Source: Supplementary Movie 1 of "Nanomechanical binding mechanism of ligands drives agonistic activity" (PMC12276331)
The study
The authors use single-molecule force spectroscopy and high-speed atomic force microscopy (HS-AFM) to study how the human immune receptor CD40 (hCD40) interacts with different subclasses of an anti-hCD40 antibody and with its natural trimeric ligand, hCD40L.

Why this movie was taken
It is part of the description of the receptor by itself, with no antibody or ligand. There are no cells: purified extracellular hCD40 (residues 20-190, His6-tagged, diluted to 10 nM) was placed on nickel-treated mica and imaged in HEPES buffer. No fluorescent marker is used; the image is AFM topography, and brighter colour is taken to mean greater height (no colour scale is shown). Single panel. Text printed beside some particles is the authors' assignment of their oligomeric state; other particles are unlabelled. The printed clock runs from 0.000 to 9.570 s over 34 frames, about 0.29 s apart. Scale bar 10 nm.

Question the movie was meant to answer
How do individual hCD40 particles on the surface behave over time, and does their arrangement relative to one another change?

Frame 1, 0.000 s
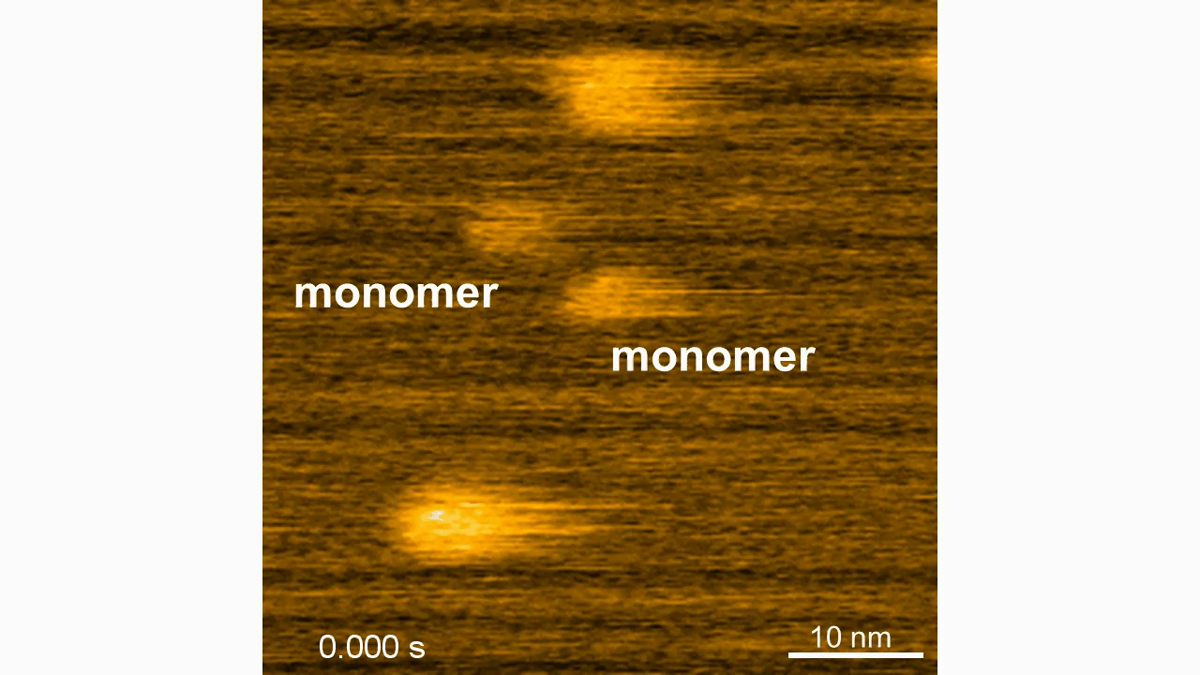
The molecules here are isolated ectodomains of CD40, a TNF-receptor-family protein of B cells, dendritic cells and macrophages. Each is a chain of small disulfide-braced cysteine-rich domains. On a cell, trimeric CD40L from an activated T cell gathers several receptors, bringing their cytoplasmic tails together to recruit TRAF adaptors and drive NF-κB signalling. These fragments lack the membrane anchor and tail, so they cannot signal. What can be asked is whether ectodomains associate by themselves, without ligand or antibody. On cells, CD40 is reported to form non-covalent dimers without ligand, largely through its extracellular part, with the membrane-distal domain mediating the contact (PMC5386471). The His-tag probably holds each molecule to nickel on the mica, perhaps loosely enough to pivot, slide or detach.

At the start, the two receptors labelled as monomers are separate: their centres lie about 9 nm apart, with bare substrate between them, close enough that modest diffusion could bring them into contact. Both are low and only several nanometres across. Two unlabelled particles are broader and both clearly taller, each with roughly three to four times the apparent volume of a monomer, so they are probably small oligomers, though receptors standing in another orientation could also look taller. The trailing streaks follow the scan lines, so they should not be read as molecular length or a flexible tail. One frame cannot yet show mobility.

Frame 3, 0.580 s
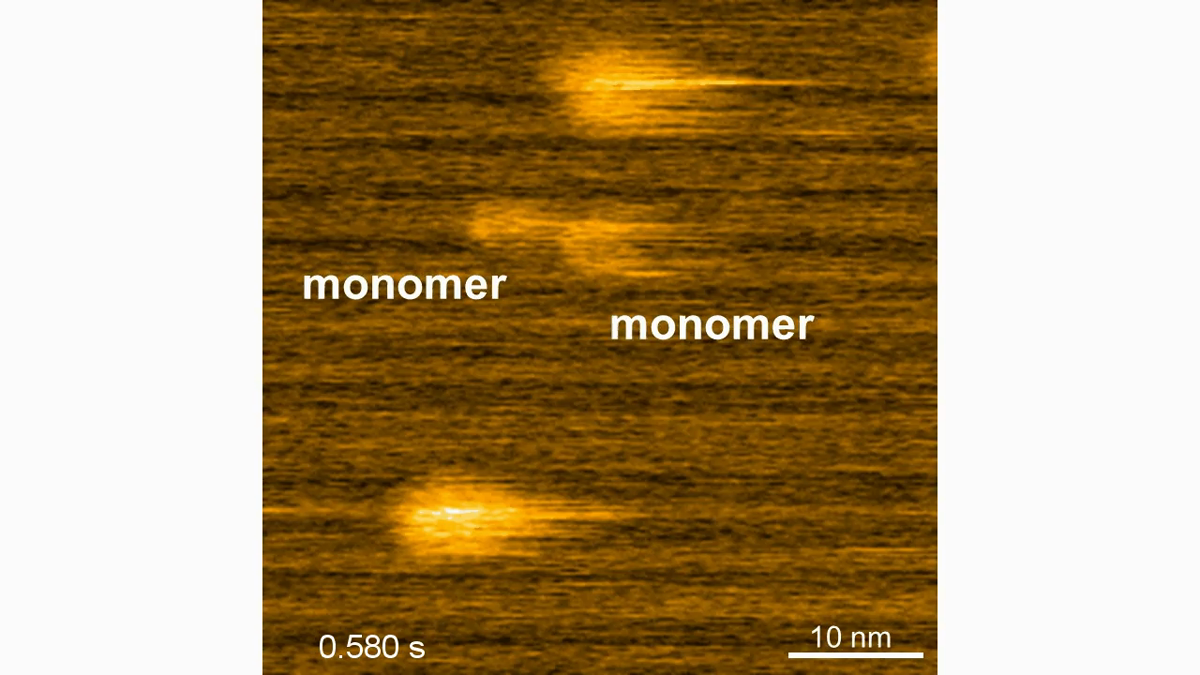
One CD40 ectodomain is mobile on the mica and comes alongside its neighbour. The second labelled monomer shifts about 4 nm in the first 0.29 s, but this step carries it round its neighbour more than toward it, and the two centres stay about 9 nm apart. A further step of 1–2 nm then closes them to just under 8 nm. The first monomer and the two taller particles barely move, so this is the molecule's own displacement, not stage drift. Such a step is vastly slower than free diffusion in buffer; the receptor is probably weakly held, hopping as His-tag–nickel or protein–mica contacts break and re-form, although a nudge from the tip could contribute. A first step with no net approach looks more like random wandering than a pull from the partner.

The receptors now nearly touch, but the ridge joining them lies along the scan lines and may be the first monomer's streak. The authors still call both monomers, and proximity alone does not show binding. A bound pair should stay together or move as one unit; a chance encounter should separate again.

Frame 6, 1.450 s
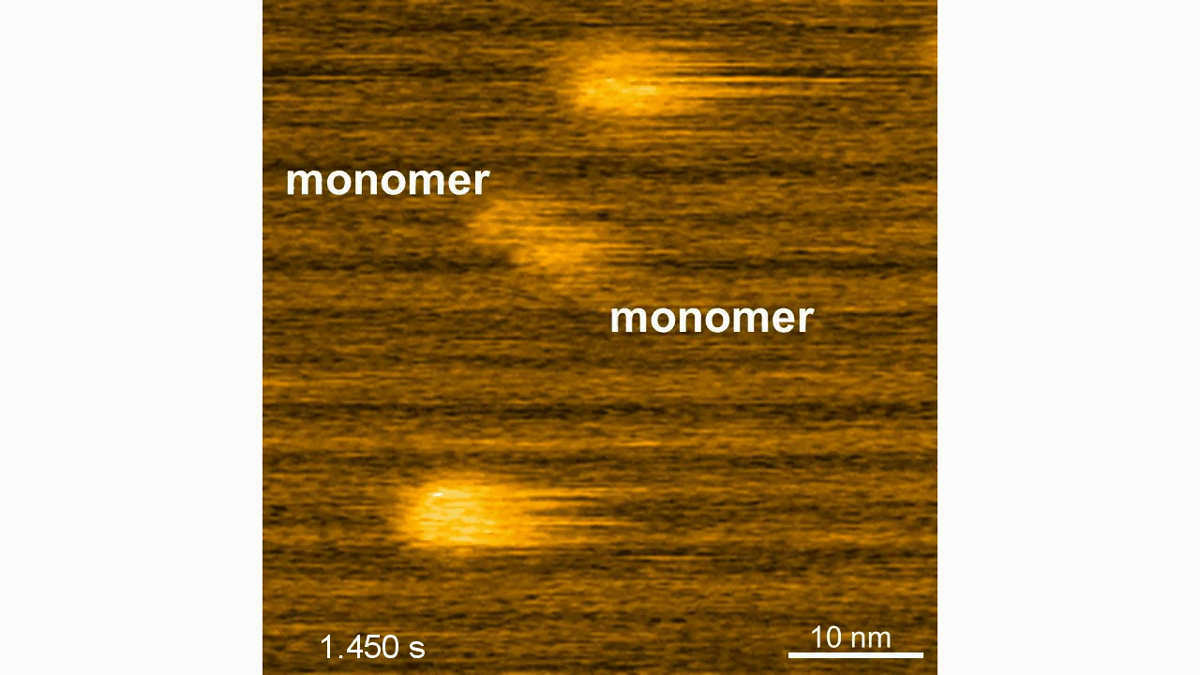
The two CD40 ectodomains stay together and close up further, so the approach was not a brush that immediately reversed. The second monomer keeps moving toward its nearly stationary neighbour, and their centres go from just under 8 nm apart to about 6 nm by 0.87 s, then to roughly 5 nm now. The raised region joining them now runs obliquely across the scan lines, so the first monomer's streak no longer explains it. The two receptors are touching, or closer than the tip can resolve, since its finite width broadens both.

Continued closeness for almost a second is what a weak receptor–receptor attraction would give, perhaps through the membrane-distal domains that mediate CD40 self-assembly on cells (PMC5386471). Slow, surface-hindered wandering could still keep two unbound molecules this close. They have not yet moved as a unit, and the authors still call them monomers, so dimerisation remains unproven. The two taller particles hold position, showing no exchange of subunits.

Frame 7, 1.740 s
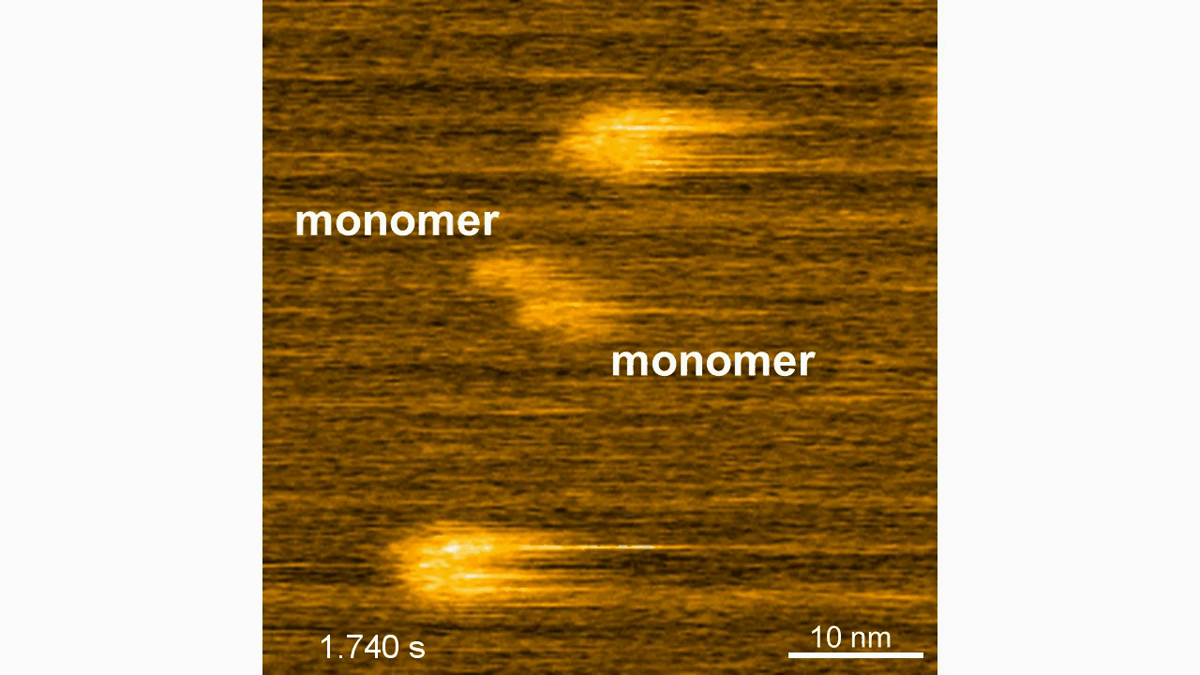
The two CD40 ectodomains keep their contact, or near-contact, for another scan, with their centres still about 5 nm apart. The approach has therefore paused: the second monomer no longer closes in, but neither does it escape. Both lobes remain distinguishable, joined obliquely, so the receptors lie side by side without merging into one compact particle.

All four particles shift about 4 nm in the same direction, which is drift of the sample or scan, so this is not the joint movement that would argue for a bound pair. Against their neighbours the two monomers hardly move. The line between them may tilt slightly, but by no more than the edges flicker between scans.

A pause at this spacing fits a weak contact between receptors, or simply two molecules each held by its own His-tag–nickel or mica contacts. The authors' labels still say monomer, and the taller particles again gain or lose no visible subunit.

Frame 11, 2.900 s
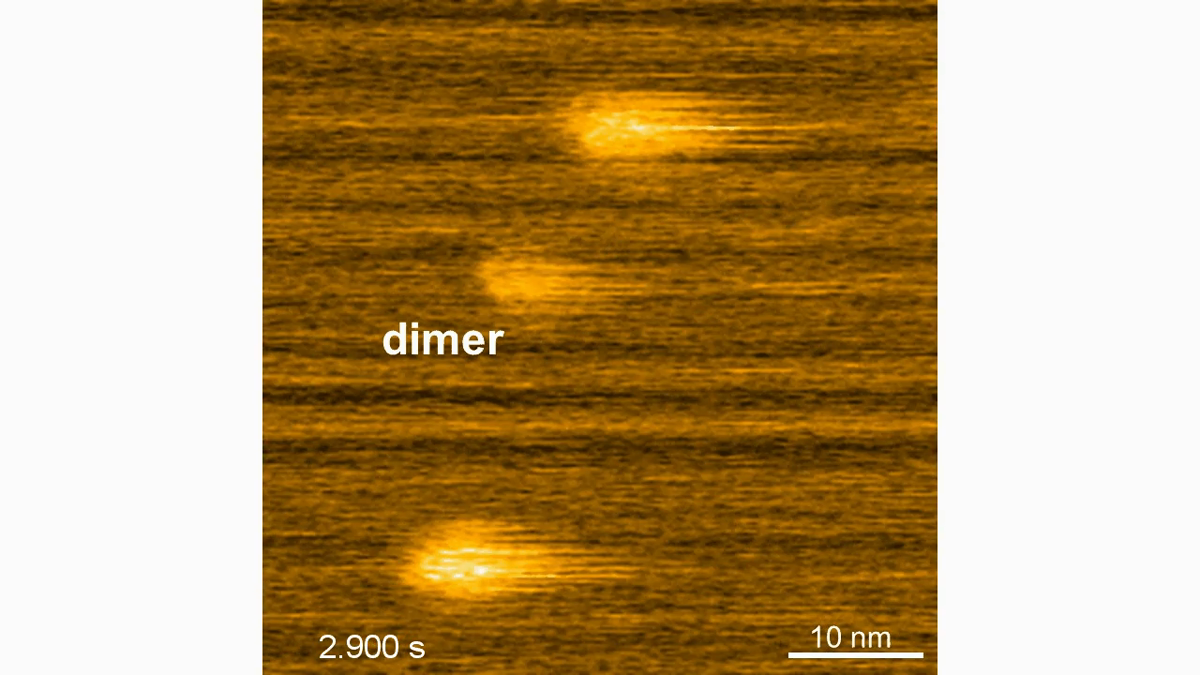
The two CD40 ectodomains pack into one compact particle, which the authors now call a dimer. The change is abrupt: the receptors stay side by side, still about 5 nm apart, through 2.61 s, then lose their separate lobes within one 0.29 s scan. The joint particle sits nearest the first monomer's position, so the second receptor apparently made the final move. The pause followed by a quick collapse suggests that contact alone was not enough. One molecule probably had to release a surface contact or pivot before the two could fit together, perhaps through their membrane-distal domains.

With no ligand or antibody present, this favours self-association, but a single frame does not show stable binding. The second receptor could instead have detached, though the remaining particle looks broader than either lobe did, which argues against that. The new particle is still lower than the two unlabelled ones, which may therefore hold more subunits or stand more upright.

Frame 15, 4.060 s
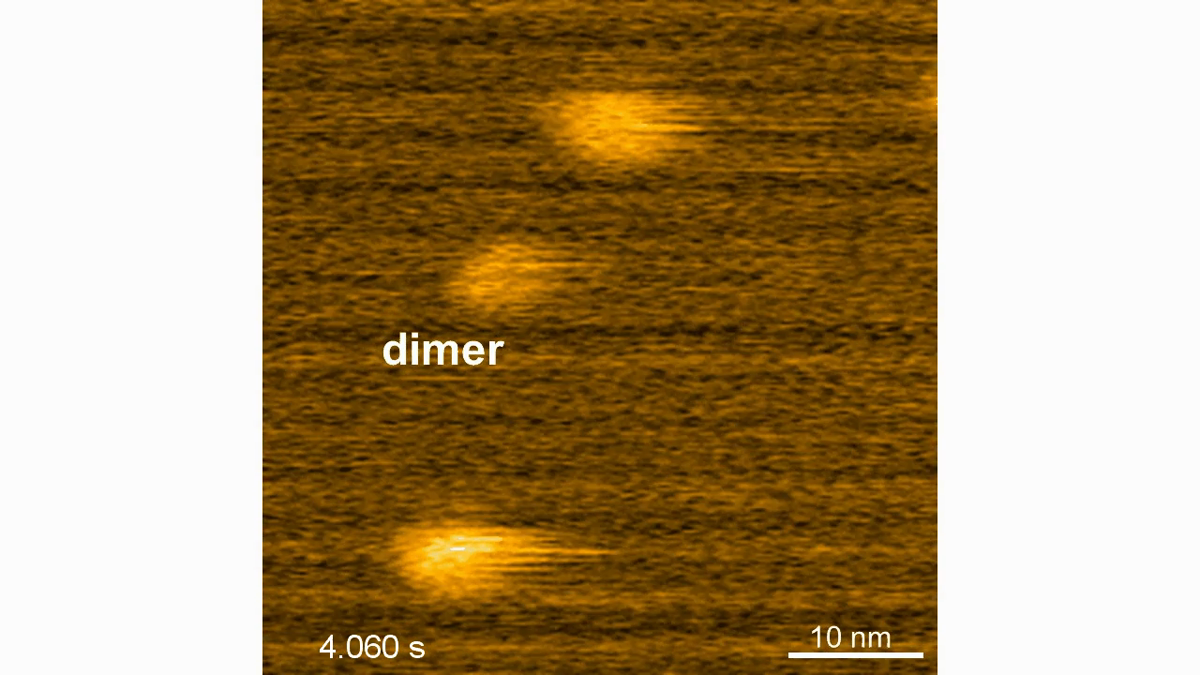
The new CD40 dimer holds together: the two ectodomains stay in one compact particle for all of the next 1.16 s, with no second lobe re-emerging and no receptor appearing in the bare substrate where the second monomer used to sit. That makes a momentary overlap unlikely and fits a contact lasting at least about a second without ligand. Confinement on the mica probably helps, since a partner that lets go can rebind before it wanders off.

The particle is rounded at first, then oblique by 4.06 s, and its long axis now tilts the opposite way from the line that joined the two monomers. The receptors may be swivelling about their contact, though a single oblique scan could be noise. All the particles slide together by just under 1 nm, so this part is drift, not joint diffusion of the dimer.

Persistence alone does not exclude loss of the second receptor at 2.90 s, because a lone monomer would also persist. Size argues against it: the particle is about 4 nm wide across the scan lines, against 2–3 nm for the first monomer, and has nearly twice that monomer's apparent volume when scaled to the taller particles. Re-separation into two lobes would settle it.

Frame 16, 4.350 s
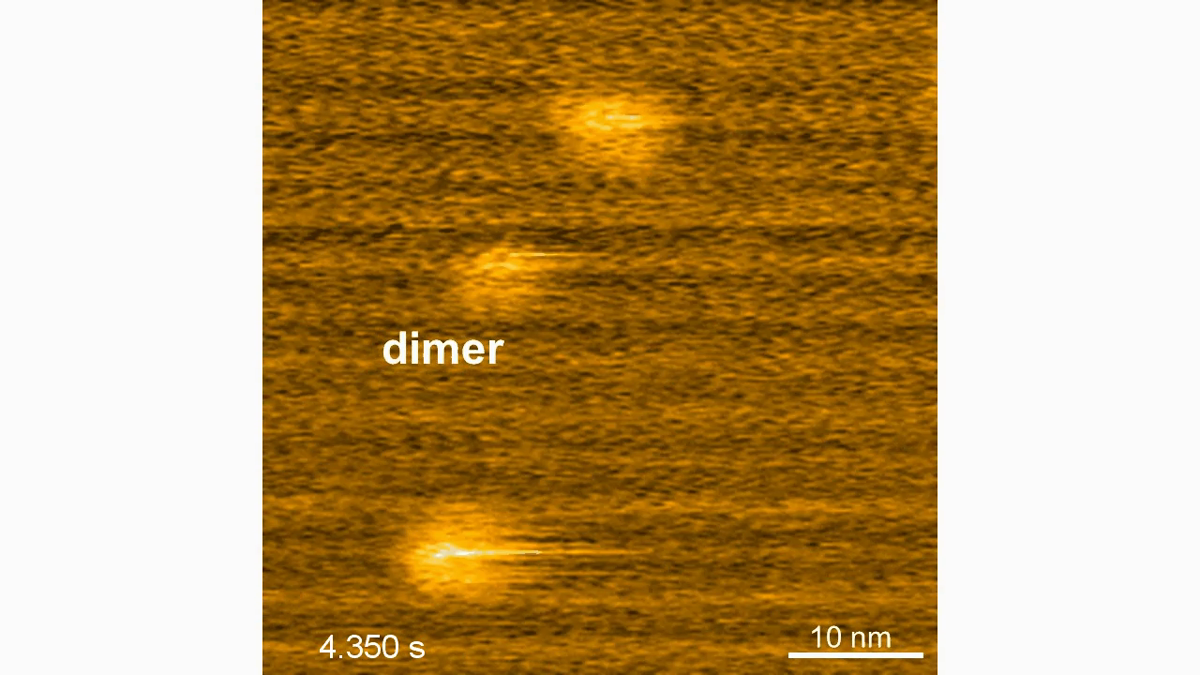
The CD40 dimer stays associated through another scan, so the compact state has now lasted about 1.45 s, roughly as long as the two receptors took to come together and touch. The pair keeps its place relative to both taller particles and its width of about 5–7 nm, and no second lobe or freed receptor appears beside it.

The oblique outline of the last scan is repeated, with the same tilt, opposite to the line on which the two monomers first lay side by side. Two scans in a row make random flicker less likely, and neither taller particle tilts this way, so the pair may have swivelled into a new arrangement. Its upper edge looks sharply raised, but that thin ridge lies along a single scan line and the neighbouring particles change texture just as much, so I would not call it a conformational change. With no ligand to clamp the receptors, anchoring to the mica probably helps keep them together. Nothing here yet distinguishes a stable dimer from one about to let go.

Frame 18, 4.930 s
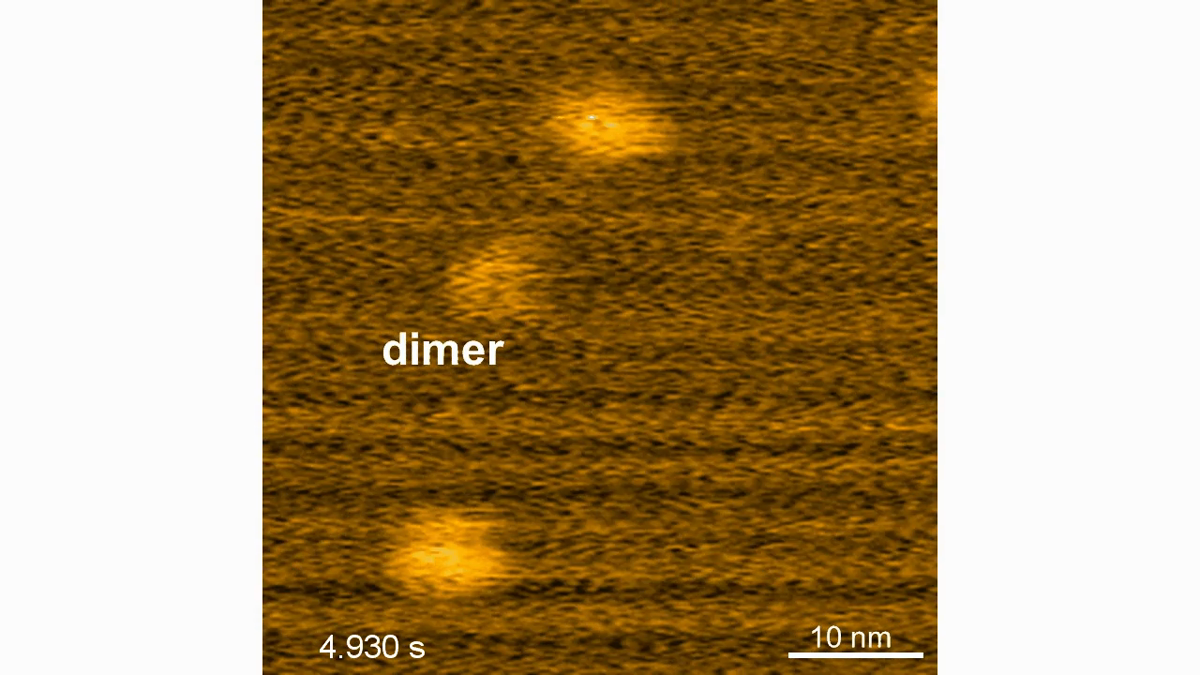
The CD40 dimer stays associated, so the compact state has now lasted about 2 s, longer than either the receptors' approach or their side-by-side pause. No second lobe separates and no freed receptor appears beside it. That lifetime is easier to explain by a receptor-receptor contact, or by rapid rebinding of a partner held close on the mica, than by a passing overlap.

The pair's outline fluctuates in size but keeps its direction: it is shallower across the scan lines at 4.64 s (about 4-5 nm), then fuller again with an oblique extension at 4.93 s. Its long axis has held the same tilt for four scans, opposite to the line that first joined the monomers. The changes in depth are within scan-to-scan flicker, but the lasting tilt suggests that the two ectodomains turned about their contact and settled there.

Both taller particles keep their places and gain or lose no visible subunit. The lower one's long streak disappears while its body remains, which supports reading such streaks as imperfect tip tracking, not part of the receptor.

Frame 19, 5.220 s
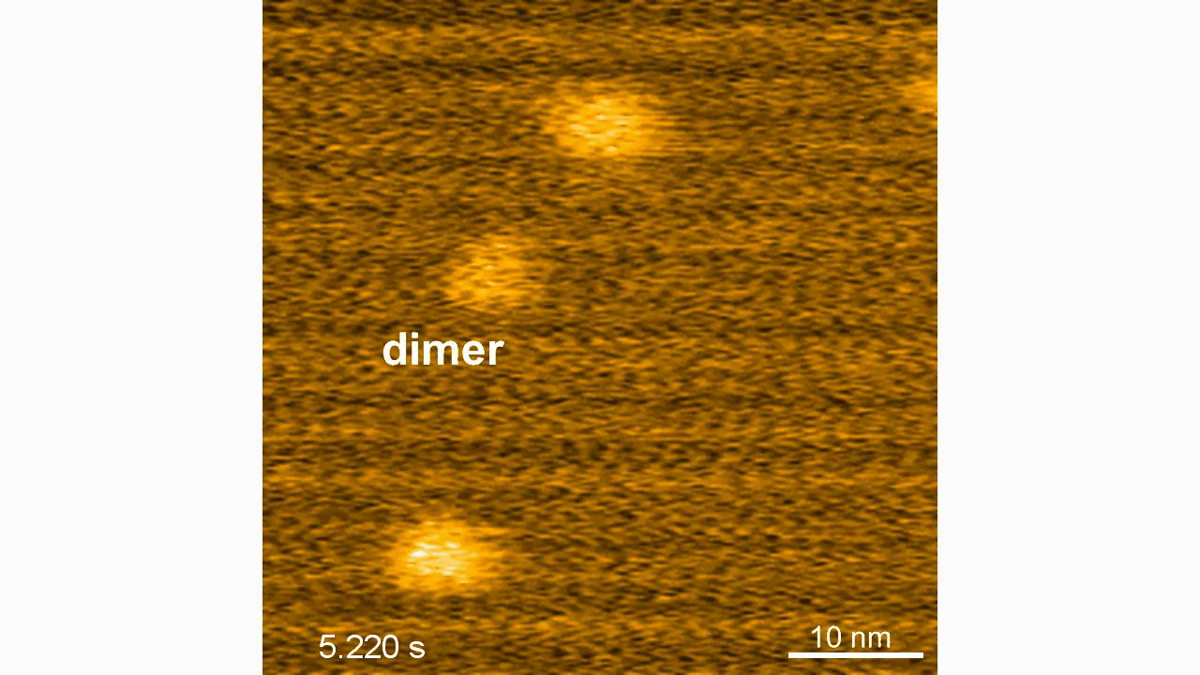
The CD40 dimer stays associated, now about 2.3 s after it compacted, and nothing suggests it is coming apart. It remains a compact, oblique particle roughly 6-7 nm long and 5 nm across, with the same tilt as one scan ago, so the extension seen then was part of a steady arrangement and not the start of loosening. The two ectodomains seem to have found a lasting seat against each other or on the mica. The substrate around the pair remains bare, with no freed receptor.

The dimer looks slightly taller, but so do both unlabelled particles, so the shared change is probably in tip tracking and not in receptor conformation. All three keep their spacing. The dimer does not wander as the second monomer did before contact, perhaps because two sets of surface contacts now hold it, or because the first monomer was already firmly anchored. That immobility also means there is still no joint movement to confirm that the receptors are bound as a unit.

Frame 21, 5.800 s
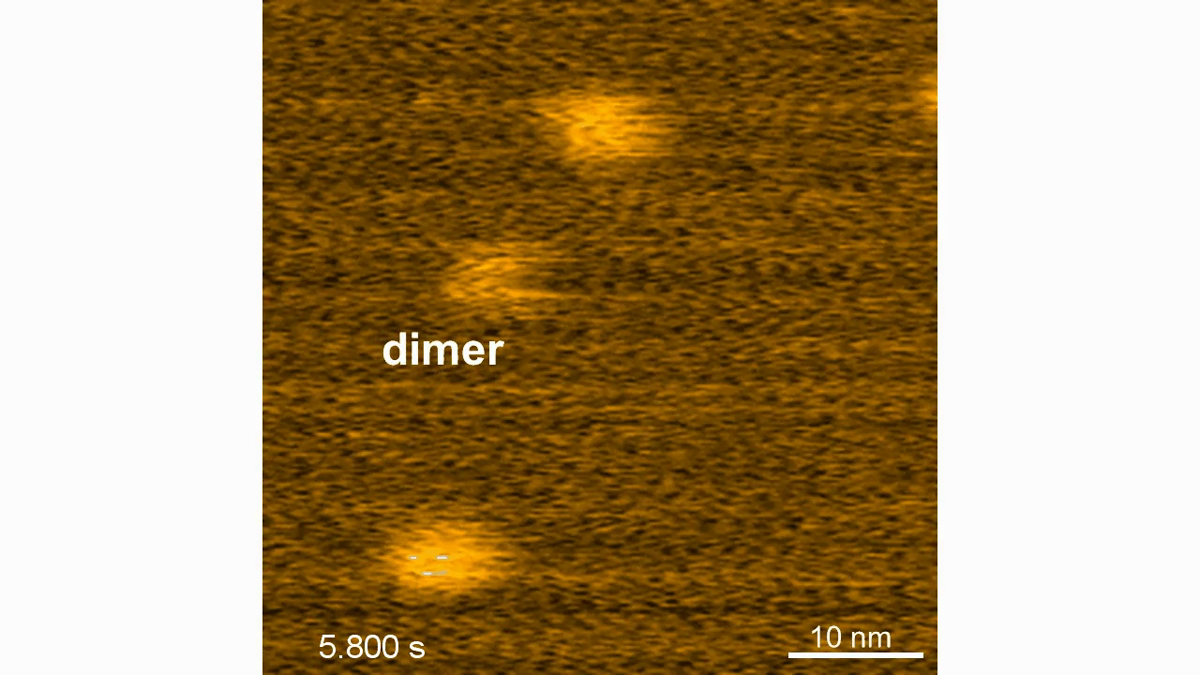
The CD40 dimer stays associated, now about 2.9 s after compacting, but its shape is less settled. At 5.51 s the pair is still one compact, slightly oblique particle. One scan later it looks forked, with two ridges about 3 nm apart that meet on one side and part on the other. The two ectodomains may be splaying while still touching at one end, as a pair held by a small, flexible contact could.

I would not call this opening yet. It appears in a single scan, both ridges run along the scan lines, and the upper unlabelled particle also becomes ragged. The whole image darkens too, so the dimer's dimmer look does not show that it lost height or a subunit.

No freed receptor appears on the surrounding mica, and the pair keeps its place relative to the taller particles. If the contact is really loosening, the two lobes should persist or move apart in the next scans. If this was rocking or poor tip tracking, the compact shape should return.

